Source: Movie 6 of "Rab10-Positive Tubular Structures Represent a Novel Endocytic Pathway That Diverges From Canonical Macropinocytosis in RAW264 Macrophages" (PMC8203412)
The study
The authors use light to switch a photoactivatable form of the small GTPase Rac1 (PA-Rac1) on and off in living RAW264 mouse macrophages, and follow the small GTPase Rab10 during macropinocytosis, the actin-driven uptake of extracellular fluid.

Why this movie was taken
It is part of a test of whether Rab10 dynamics depend on microtubules. The cell expresses EGFP-Rab10 (green, the only channel shown) together with PA-Rac1 (not shown) and is treated with nocodazole, a drug that depolymerizes microtubules (3.3 µM in the text). PA-Rac1 is repeatedly activated and deactivated; in the paper's EGFP-Rab10 experiments the 488 nm imaging light itself does this, with 15 s intervals given for one such experiment. Single panel, live fluorescence imaging. Played at 80 times real speed; no clock is visible in the two frames seen, and the exact interval and duration of this movie are not stated. Scale bar 10 µm. No untreated cell is shown.

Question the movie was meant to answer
Where is Rab10 in a nocodazole-treated cell during PA-Rac1 cycling, and how do the labelled structures change shape and position over time?

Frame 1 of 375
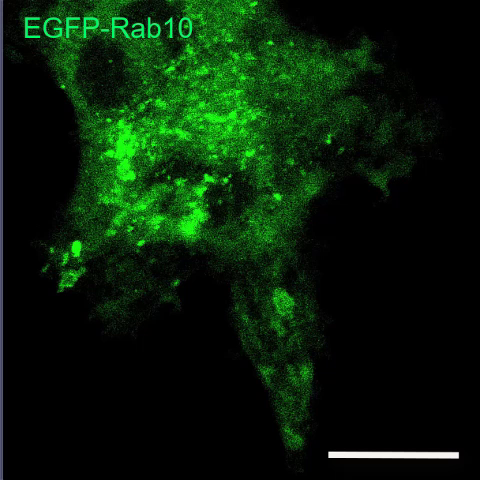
This RAW264 macrophage takes up fluid by pushing actin-rich ruffles from its surface, folding them into cups and sealing the cups into macropinosomes. Active Rac1 drives ruffle and cup assembly, and it generally has to be switched off for cups to close and mature. Rab10 cycles between a soluble, GDP-bound pool and a GTP-bound pool on membranes. In other cells it marks Golgi and endosomal carriers, including tubules that motors draw out along microtubules. Cycling PA-Rac1 in nocodazole therefore asks whether Rab10 can still reach forming cups, and whether its membranes can still elongate and move, without those tracks.

At the outset, Rab10 occupies both pools: a haze fills the cytoplasm but spares a rounded, probably nuclear region, while puncta and irregular clumps crowd the cell body. Their scatter would fit Golgi and endosomes dispersed by microtubule loss, though no untreated cell is shown for comparison. The broad, ragged lamella carries little Rab10 beyond the haze and a few puncta. Rab10 also outlines a patch about 2 µm wide in the tapering extension, possibly a cup or macropinosome, and an irregular cluster at the opposite margin. No long tubules stand out, and one frame cannot tell whether Rac1 is already acting.

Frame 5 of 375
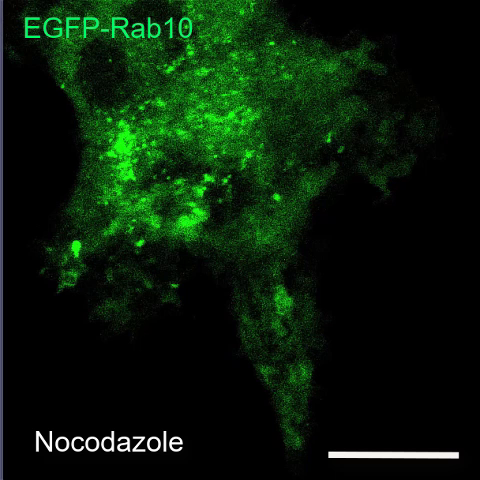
Rab10 membranes are being remodelled locally while the cell as a whole holds its shape. At the margin, the irregular cluster loses much of its Rab10 signal and small neighbouring puncta fade, yet the compact oval structure beside it stays bright and now tapers into a short tail. In the thin lamella next to it, faint curved Rab10 profiles rearrange, as expected if actin-driven membrane folds are shifting, though actin is not labelled. The patch in the tapering extension also narrows, so it is a deformable structure, but it shows no clear closure into a vesicle.

Most larger clumps and many puncta in the cell body stay near their earlier positions, which fits limited long-range transport without microtubules, but the interval is too short to test that. Signal drops across much of the cell, so bleaching or a focus shift may explain part of the fading, and Rab10 release from membranes cannot be inferred. No broad new ruffle marks a Rac1 response yet.

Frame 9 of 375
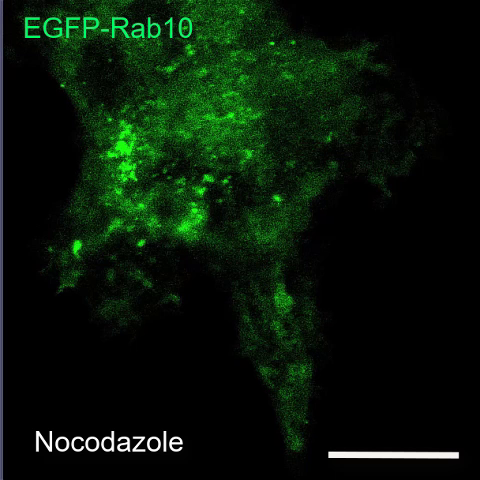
The cell keeps its Rab10 membranes largely in place, with remodelling still confined to small structures and thin margins. The large clump below the probable nucleus now reads as separate puncta along the same axis, and the clumps deeper in the cell body hold their positions. This persistence adds modest support for restricted long-range movement without microtubules, although anchored Golgi or endosomal membranes could look the same in an untreated cell.

In the thin lamella beside the oval structure, faint Rab10 profiles become short, slanted streaks, probably as membrane folds shift. The patch in the extension loses its outlined look and becomes more solid, so a fluid-filled cup there is less certain. Cytoplasmic haze and puncta dim together, which favours bleaching or focus drift over selective Rab10 release. No new ruffle, ring-shaped macropinosome or long tubule shows a Rac1 response yet.

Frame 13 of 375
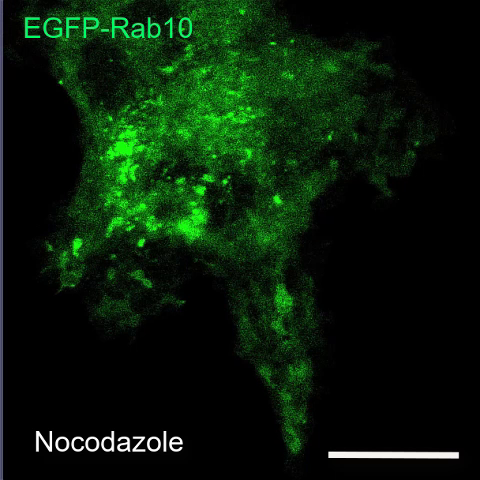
The cell's Rab10 membranes brighten again without being redistributed. Clumps, puncta and cytoplasmic haze all recover together, even in the broad lamella, so the earlier dimming was not mainly bleaching, which would not reverse; a focus or illumination change fits better. For the same reason, the apparent swelling of the clump beside the dark cavity in the cell body cannot be read as new Rab10 recruitment from the soluble pool.

Against that shared rise, small peripheral membranes still change shape. The oval structure at the margin brightens little, while a faint looped profile becomes clearer just below it, possibly a folded ruffle or an open cup. In the adjoining thin lamella, one streak thickens into a short, tapered body. Probably local actin forces or membrane tension reshape these structures, neither of which needs microtubules. The main clumps stay put, and no closed, fluid-filled macropinosome or long tubule is evident, so a Rac1 response remains unproven.

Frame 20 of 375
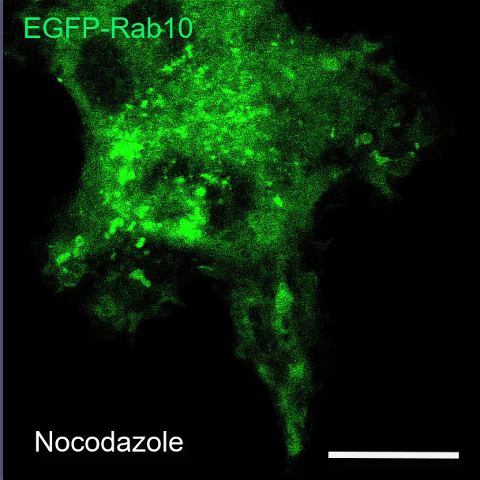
The cell now gathers Rab10 onto discrete membranes in the broad lamella, which earlier carried little beyond haze. A ring about 1 µm across and a brighter branched structure appear together near the ragged edge, and both go on brightening into the last frame. Each gains more than threefold while the surrounding haze rises by only about a quarter, so local recruitment or arrival of Rab10 membrane fits better than the shared brightening, although a tilt into focus is possible. The ring could be a small macropinosome or a cup seen in cross-section; no cup is seen sealing. The branch may be a folded ruffle or a short tubule.

Rab10 also borders a small dark space in the tapering extension, while at the opposite margin the oval structure dims as an elongated body brightens beside it. Peripheral Rab10 membranes can therefore form or reshape in nocodazole, perhaps driven by Rac1-dependent actin, though activation timing is unknown. The main clumps brighten with the cytoplasm but stay put.

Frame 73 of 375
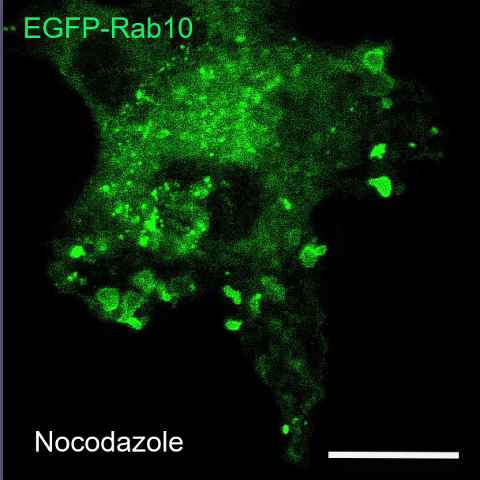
The cell has shifted its Rab10 pattern toward the periphery, where compact Rab10-rich bodies about 1-2 µm across now line the broad lamella, the base of the extension and the opposite thin lamella. Several have brighter rims, as expected for cups or young macropinosomes, while the solid, angular ones may be folded ruffles. The body at the notch of the broad lamella brightens even while the rest of the cell dims, so Rab10 recruitment or membrane folding there fits better than a general signal change.

In the cell body, the large clump near the concave margin is gone and the remaining membranes are mostly puncta beside the dark cavity. The main clumps are therefore less fixed than I suggested, although a focus change may contribute. Rab10 can probably concentrate at the edge without intact microtubules, through the soluble pool or local actin-driven folding. No cup visibly seals, no long tubule extends, and Rac1 timing remains unknown.

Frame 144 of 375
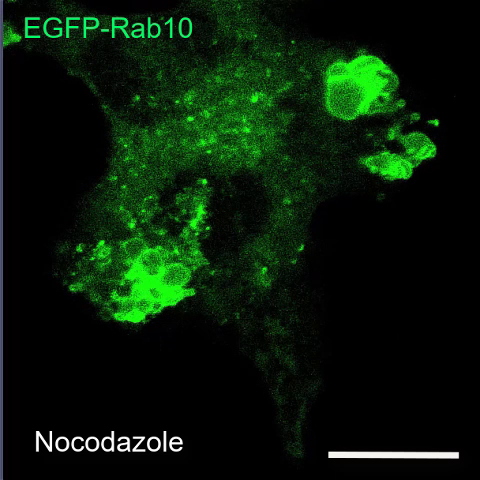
The cell now concentrates Rab10 at two peripheral sites, where large membrane compartments have built up. In the broad lamella, a faint outline beside an existing small body brightens within a few images into a rimmed compartment, which is about 3 µm wide by the end and sits in a cluster 5-6 µm across; smaller rings form along the outer edge. Rings and folds also pack together in the opposite thin lamella. This growth makes active macropinocytic folding much more likely, probably driven by PA-Rac1; in other work on these macrophages, continued Rac1 activation made cup- or pocket-like structures accumulate without macropinosomes forming (PMC4179697). No cup visibly seals, and merging or overlap could add to the size of the clusters.

The solid bodies at the notch of the broad lamella and at the base of the extension disappear, each thinning to a streak first, so these membranes are transient. Cell-body haze first rises with the clusters, then after about frame 95 falls by more than a third while the clusters keep gaining and total signal falls less. Rab10 is therefore probably recruited from those central pools, with bleaching or focus contributing. Rab10 evidently accumulates peripherally in nocodazole, though residual microtubules cannot be excluded; no long tubules extend.

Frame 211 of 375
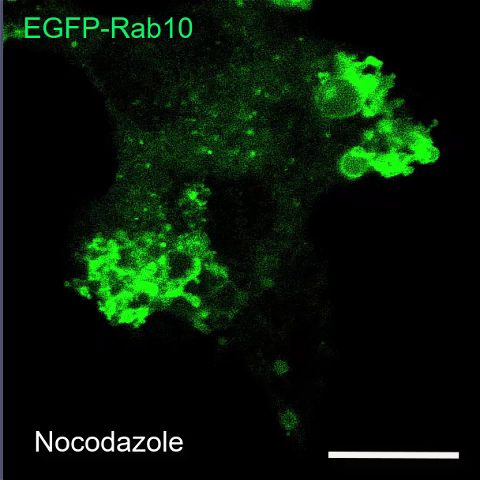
The cell keeps adding Rab10 membrane to its two peripheral sites, now as interconnected networks rather than compact clusters. In the thin lamella, the cluster spreads to about 10 µm across, its membranes weaving around several dark spaces, including a bright-rimmed compartment over 2 µm wide with a fainter one beside it. Those dark interiors, clearer than before, fit fluid-filled cups or macropinosomes, though none is seen sealing.

At the broad lamella, the large compartment widens from about 3 to 3.5 µm and, late in the interval, gains an internal Rab10 spot, possibly an infolding or overlying vesicle, while the neighbouring cluster grows and forms a ring about 2 µm wide. The compartment is thus still growing, by folding, fluid entry or fusion, rather than merely persisting.

Short stubs and branches project from both networks, so limited elongation remains possible, but none becomes a long tubule. Probably, membrane that microtubule motors would otherwise draw away stays crowded near its source; without an untreated cell in this movie that is unproven. Two small Rab10 structures, ring-like at times, also appear in the extension, so new sites still form.

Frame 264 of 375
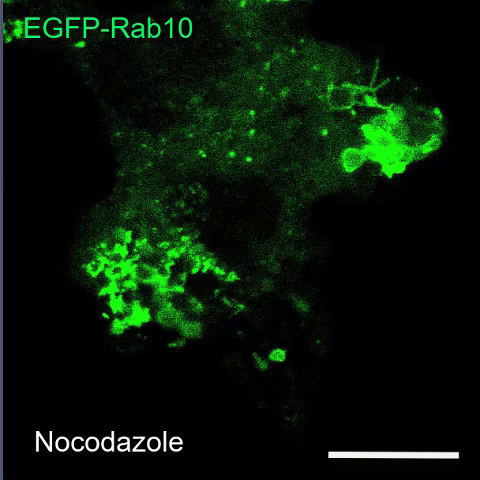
The cell is now shrinking and reshaping the compartments it built. In the broad lamella, the bulky folded membrane around the large compartment draws in and is mostly gone by about frame 249. The compartment itself turns angular, as if pulled at its corners, then narrows from about 3.5 to 2 µm, and its Rab10 rim fades late in the interval. A fragment separates beside it, rounds into a ring about 1 µm wide and vanishes. The knob-like ring on the lower cluster also shrinks. Fluid loss, membrane removal or reopening could each cause this.

Straight Rab10 processes about 2 µm long are left radiating beside the shrunken compartment, and a thin strand links it to the lower cluster. The longest is already visible as a strut while the bulky membrane is retreating, so these look like remnants held under tension rather than tubules growing outward; membrane tubules or surface retraction fibres both remain possible. They hold their length, as expected without motor-driven pulling.

The lower cluster stays bright, and a new, faintly walled compartment over 3 µm wide opens at its outer side in the last images. In the thin lamella, the ringed network breaks into short fragments late on. The rim fades without a sustained rise in cytoplasmic haze, so a return of Rab10 to the soluble pool is not shown.

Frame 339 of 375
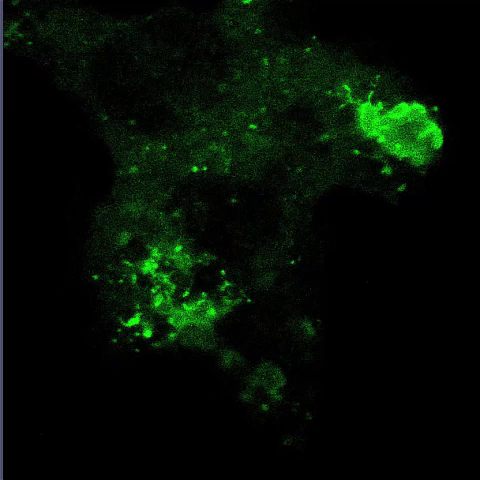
The cell's two peripheral sites now diverge: the broad lamella rebuilds large compartments while the thin lamella loses Rab10 membrane. In the broad lamella, the old shrunken compartment breaks up by about frame 290 and the knob beside the lower cluster fades. The faint-walled compartment at the outer edge instead brightens into a scalloped profile 4-5 µm wide, and a second, 2-3 µm wide, becomes distinct beside it as the lower cluster thins to a small branched tail. Renewed Rac1-driven cup or macropinosome formation, or fusion of older compartments, would fit; no sealing or fusion is resolved, and the two can still be told apart at the end.

Short, branched Rab10 processes remain where the old compartment collapsed, and lamellar cytoplasm extends beyond their tips, so they are more likely membrane remnants or tubules within the cell than retraction fibres. They bend and branch but stay about 1-2 µm long, so short elongated membranes can exist with microtubules disrupted but go little further.

In the thin lamella, the network thins to fragments and puncta around a dark space, and a marginal clump shrinks before the cell dims overall, suggesting local Rab10 loss or membrane dispersal. In the extension, faint lobed folds emerge as the compact body shrinks and disappears, so surface folding probably starts anew there.

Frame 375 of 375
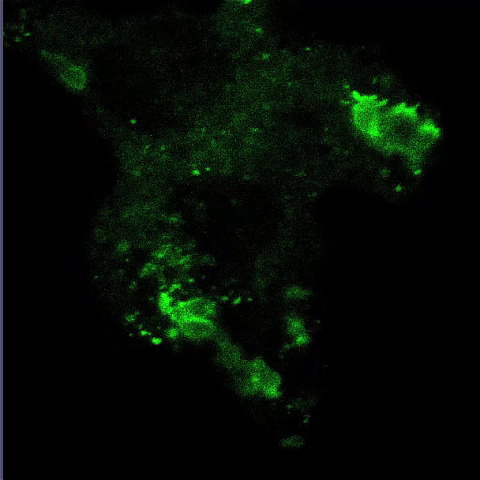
The cell shifts Rab10 from the scattered network onto folds and compartments at the base of the thin lamella and in the extension. Upper fragments fade as two rounded profiles sharpen below them, divided by a bright shared boundary, as expected for neighbouring cups or macropinosomes pressed together, or a folded ruffle. In the extension, the lobed folds brighten and then compact; the extension's signal doubles even though the cell as a whole dims, so Rab10 is probably concentrating there. A Rab10-outlined structure about 3 µm long also emerges at the upper end of the concave margin, so new sites still form, probably through Rac1-driven folding.

At the broad lamella's edge, the boundary between the two compartments is clearest early in the interval and softens again later, so their fusion is neither shown nor excluded. Their rims turn jagged and sprout short stubs, while the branched processes beside them mostly disappear or draw in. No long tubule forms and no cup visibly seals. Thus Rab10 still reaches and reshapes peripheral membranes in nocodazole, but whether microtubules normally lengthen these tubules cannot be told from this cell alone.

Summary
Macrophages drink fluid by folding actin-rich ruffles into cups, which seal as macropinosomes. Rac1 drives the folding, and Rab10 moves between cytosol and membranes. Times are frame numbers. The file holds 100 distinct images, each repeated three or four times; at 80 times speed they would be about 10 s apart if the file plays at 30 frames per second. The whole cell brightens and dims together every five images, probably through focus or illumination, so brief shared changes are not Rab10 moving.

At frames 1-13, Rab10 sat in cytoplasmic haze and in puncta and clumps of the cell body, probably Golgi and endosomes. By frame 73, compact or rimmed Rab10 bodies lined the margins. From about frame 76, Rab10 built up in a rimmed compartment in the broad lamella, and a network grew in the thin lamella. By about frame 249, the folds around that compartment had drawn in, leaving short straight processes, and it broke up by about frame 290. The lower cluster beside it stayed bright until about frame 290-300 and gave way to two new compartments. By frame 375, the thin-lamella network had mostly dispersed, leaving rounded profiles at its base and folds in the extension.

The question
The movie answers this partly. In nocodazole, Rab10 leaves its central prominence and concentrates on peripheral folds and cup- or macropinosome-like compartments (frames 73-375). These enlarge, shrink, fragment and re-form, mostly within the same marginal regions. Processes of about 1-2 µm are left as membrane draws in (frames 223-264) and later mostly disappear, but no long tubule forms. In the authors' companion Movie 2, a PA-Rac1 cell with no nocodazole noted draws out Rab10 tubules more than 10 µm long, and in their Movie 5 such tubules extend along microtubules. Rab10 recruitment therefore probably does not need intact microtubules, while long tubules probably do.

One cell per condition cannot prove this, and microtubule loss is not verified. Light timing, actin and fluid are also unseen, so no change can be assigned to a Rac1 switch, and no cup visibly seals.

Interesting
1. Rab10 builds up mainly at two margins, although the imaging light presumably reaches the whole cell. Local lipids, actin or Rab10 activators may license these sites. The pattern is clear, the cause uncertain. Image PA-Rac1, actin and a PI(3,4,5)P3 probe together, then illuminate other margins.

2. The two margins hold about 9% of the measured signal at frame 1 and 55% by frames 208-245, while total signal falls only about 10%. This points to redistribution from a limited, shared Rab10 pool more than to bleaching. Confidence is moderate, since one plane is seen, focus varies and bright membranes saturate. Photoconvert central Rab10 and ask whether it reaches the margin; compare GDP-locked Rab10 and volume imaging.

3. The concave margin draws inward by 2-3 µm, mostly before frame 190, while the opposite side of the cell base barely moves. In other cells, microtubule loss releases GEF-H1 and activates RhoA (PMC7399486), so contraction could also shape compartments or limit tubules, confounding the loss of tracks. The movement is fairly secure, its cause is not, because Rac1 itself reshapes cells. Add a membrane marker, and test nocodazole with a ROCK inhibitor or GEF-H1 depletion.

